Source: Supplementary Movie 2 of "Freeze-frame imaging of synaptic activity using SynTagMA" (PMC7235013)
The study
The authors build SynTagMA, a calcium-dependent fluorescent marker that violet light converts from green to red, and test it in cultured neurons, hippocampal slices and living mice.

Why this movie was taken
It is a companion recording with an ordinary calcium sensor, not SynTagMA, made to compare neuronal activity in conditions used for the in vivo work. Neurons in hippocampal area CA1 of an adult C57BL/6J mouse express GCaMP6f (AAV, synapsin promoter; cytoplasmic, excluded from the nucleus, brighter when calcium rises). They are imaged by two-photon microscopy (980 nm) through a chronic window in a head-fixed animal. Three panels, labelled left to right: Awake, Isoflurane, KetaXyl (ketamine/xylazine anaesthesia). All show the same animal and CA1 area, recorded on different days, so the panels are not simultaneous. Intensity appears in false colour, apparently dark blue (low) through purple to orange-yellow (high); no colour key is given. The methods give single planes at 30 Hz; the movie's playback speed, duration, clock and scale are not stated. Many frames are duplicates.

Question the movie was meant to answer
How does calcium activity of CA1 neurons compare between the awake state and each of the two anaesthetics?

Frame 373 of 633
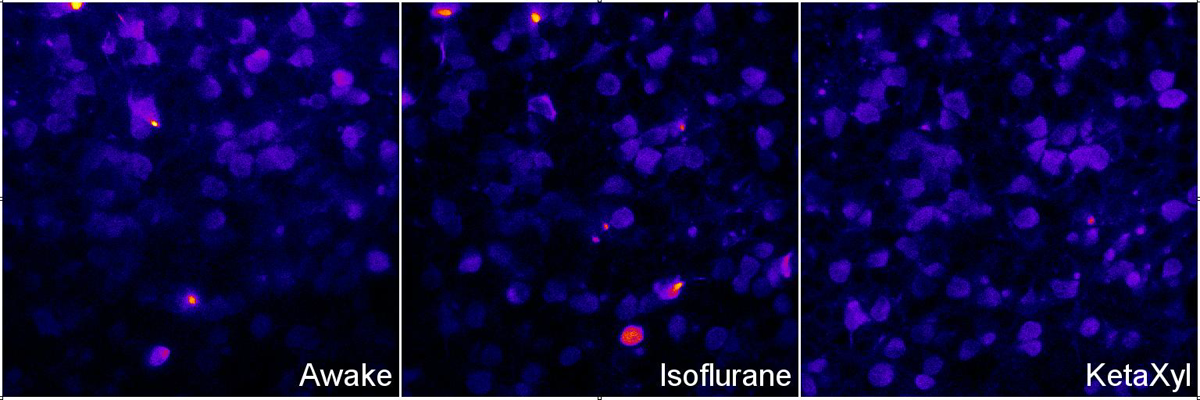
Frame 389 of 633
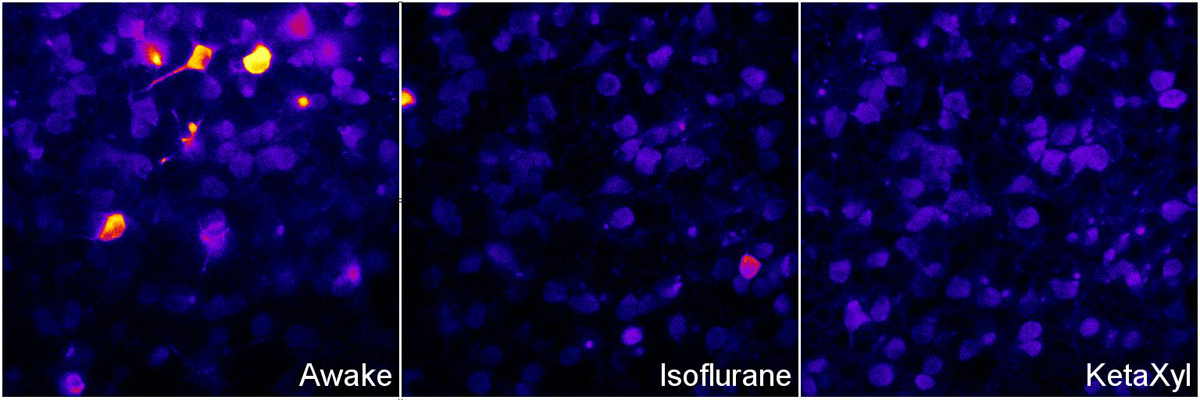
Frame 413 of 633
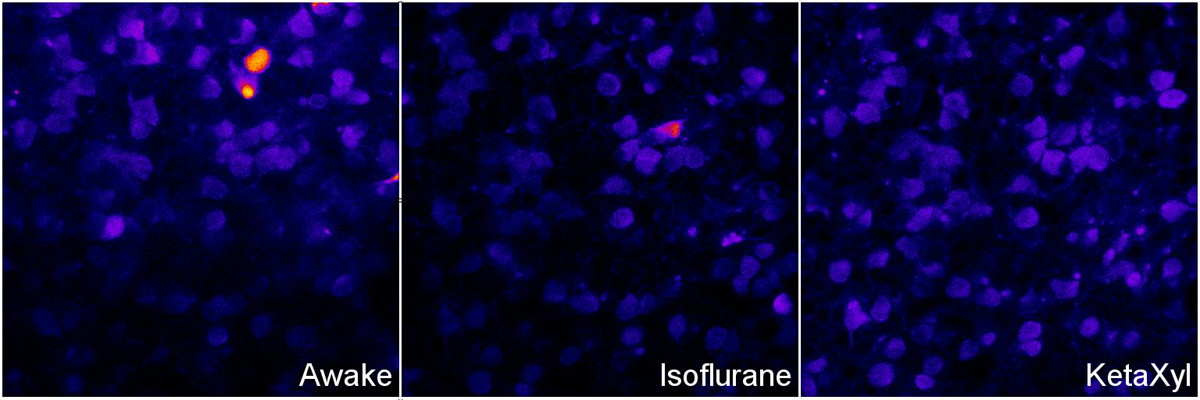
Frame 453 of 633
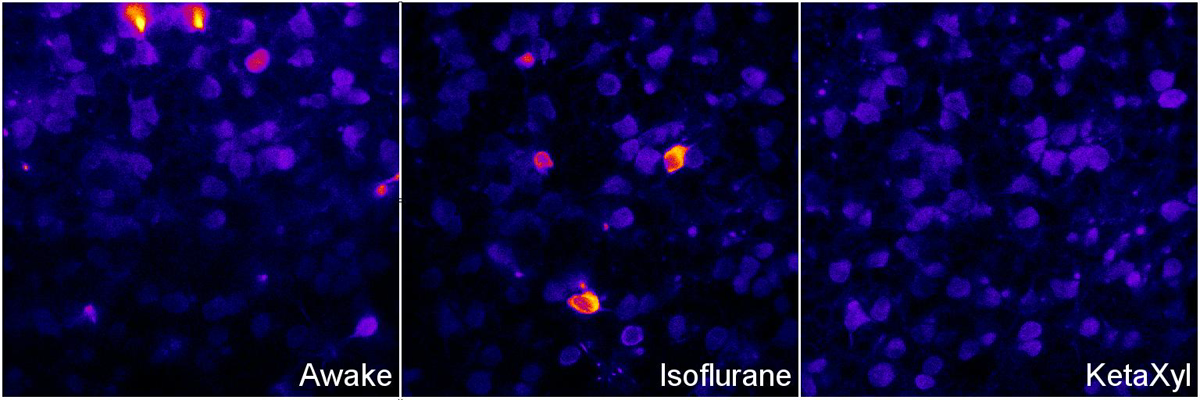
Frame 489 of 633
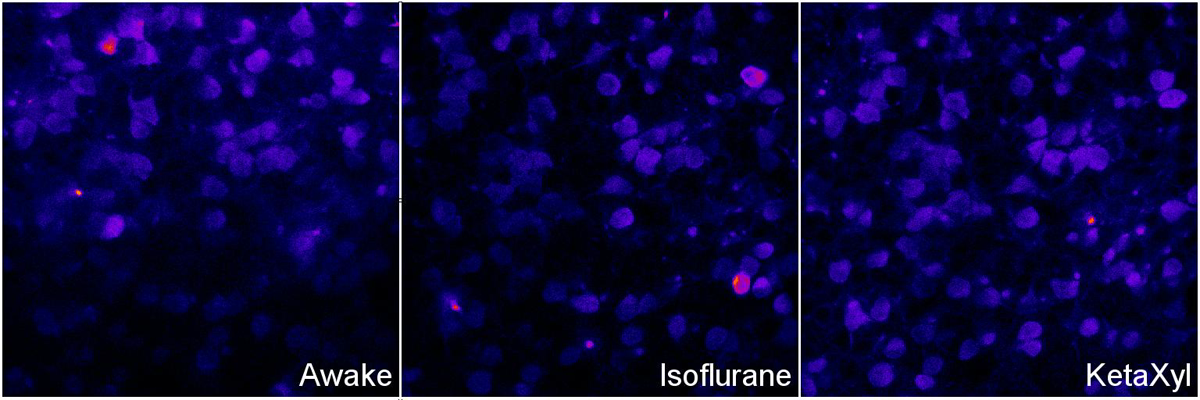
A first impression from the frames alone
The few events left under ketamine/xylazine may occur together. Although events are very rare here, the notes record several near-coincidences between separate structures. The spot's weaker flare near 373 comes with a short process elsewhere. The spot and the spindle-shaped soma brighten together near 397-398. The spot and another short process light up almost together before 553. The spot flares again close to the soma's weak response near 587. In such a quiet field, pairing could mean that the remaining calcium entry is gated by brief network-wide depolarised phases. Ketamine/xylazine is known to produce slow oscillations in cortex. The summary treats these events as isolated. With about twelve spot flares, chance is still possible.

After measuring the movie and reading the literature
Some rare events under ketamine may coincide
In one recording of a mouse hippocampus almost silenced by ketamine/xylazine, most of the remaining calcium flashes occur alone, but nine movie frames hold simultaneous onsets in two or more separate structures where about four would be expected by chance; the cause was not tested.

Three tests that would settle the cause could not be run: there is no LFP, no second ketamine recording, and no way to trace neurites out of the plane. What follows is about coincidence in one field of one mouse.

Under ketamine/xylazine this CA1 field is nearly silent. After inverting the false colour, the remaining events are real: fast rise, decay over a few frames, in a panel with almost no residual motion. Of the reader's four pairings, two hold in the same frame: 373, the spot with a distant process, and 397, the spot with the spindle-shaped soma and weaker structures. Before 553 the partners are one to two kept frames apart. At 587 the spot had fired six kept frames earlier.

Treating two neighbouring structures as one, there are 56 onsets in 10 units. Nine frames contain simultaneous onsets where shuffled traces give 3.8 (p=0.004). These hold 20 of 56 onsets; 36 of 56 have no same-frame partner. Jitter and distance limits leave the excess, and automatic selection of structures gives 16 pairs against 6.9 (p=0.003), with some double-counted structures. Against it, strong onsets without the spot are at chance (2 against 1.25, p=0.35), strong onsets without frame 397 are borderline (p=0.058), the first half alone is not significant (p=0.15), and wider windows weaken it. I read this as likely but insecure.

Gating by network-wide depolarised phases is untested and gains little support. Neuropil is only marginally higher in event frames, and events do not gather around neuropil peaks. Two field-wide additive flashes at 167 and 335 are unrelated to the pairings. Awake and isoflurane panels show same-frame excess as well, so nothing here is special to ketamine.

The source paper reports only reduced activity; Fig. 7, the supplementary captions, the review file and the movie description give no GCaMP timing, and the Reporting Summary was unreadable. The nearest work opened, Yang et al. (PMC8016109), found spikes more coupled to the 0.5-1 Hz LFP under ketamine/xylazine, yet correlations among the most reduced of the anaesthetics tested. The coupling makes occasional coincidence unsurprising; the decorrelation says it is not dominant. What may remain new is that sparse residual events, small processes included, coincide above chance. The open 5-minute recordings of PMC8964694 could test it.

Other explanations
1. Chance or selection (0.25). For: nine moments, many thresholds tried, strong onsets without A indistinguishable from chance. Against: automatic selection gives the same direction (2.3-2.6x).
2. One neuron or neurite counted twice (0.15). For: the 415 event is one elongated process; D and K co-fire and lie 32 px apart; I is two detections 18 px apart. Against: merging D and K leaves 14 against 4.2; pairs at least 120 px apart 9 against 3.2 (p=0.006); A, B, C and D each also fire without the other three. Long neurites not excluded.
3. Motion or brightness artefact (0.05). For: field-wide additive flashes at 167 and 335 (17.8 and 14.0 z in neuropil) inflate uncorrected automatic detection (13 ROIs at 167). Against: none of the nine coincident frames is a flash frame; local subtraction and blanking leave the excess; shifts at most 0.05 px. Frame 139 does carry a small neuropil rise (4.0 z).
4. Network-wide depolarised phases as the specific cause (0.15, a subset of the best explanation): untested; the neuropil results speak mildly against a field-wide form.

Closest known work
Nearest: PMC8016109 (Yang et al., PLoS Biol 2021), opened. Same: CA1, GCaMP6f, awake/Iso/Keta/Xyl in one field; reduced transients; spikes more coupled to 0.5-1 Hz LFP under Keta/Xyl. Different, and against a strong reading: correlation and population coupling are most reduced under Keta/Xyl and MMF, including spike-time tiling at 1 s and 10 ms. What may be left as new: above-chance same-frame coincidence of sparse residual events, small processes included, tested against shifted traces; I did not find it in the passages read, though I did not read the whole paper.
PMC8964694 (Sci Data 2022), opened in passages: open 5-min recordings that could test it; no such result in the passages.
PMC3564232 (slow oscillation and ripples, model): opening only, not opened.

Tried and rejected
A first detection returned nothing and was replaced by block baselines. The automatic detector without local subtraction gave 120 against 30.5, inflated by the flash at 167 (45 against 24.8 without it); replaced by the locally corrected version. The 167/335 flashes as 'network phases' were rejected: no event clustering around them, near-equal increments at all brightness levels, barely correlated patterns (0.09-0.12); their cause is unknown. Ketamine-specific synchrony was rejected: awake and isoflurane show excess too (1.5x and 1.3x against 2.3x), and the larger KetaXyl ratio rests on 16 pairs, so the ratios cannot be ranked.

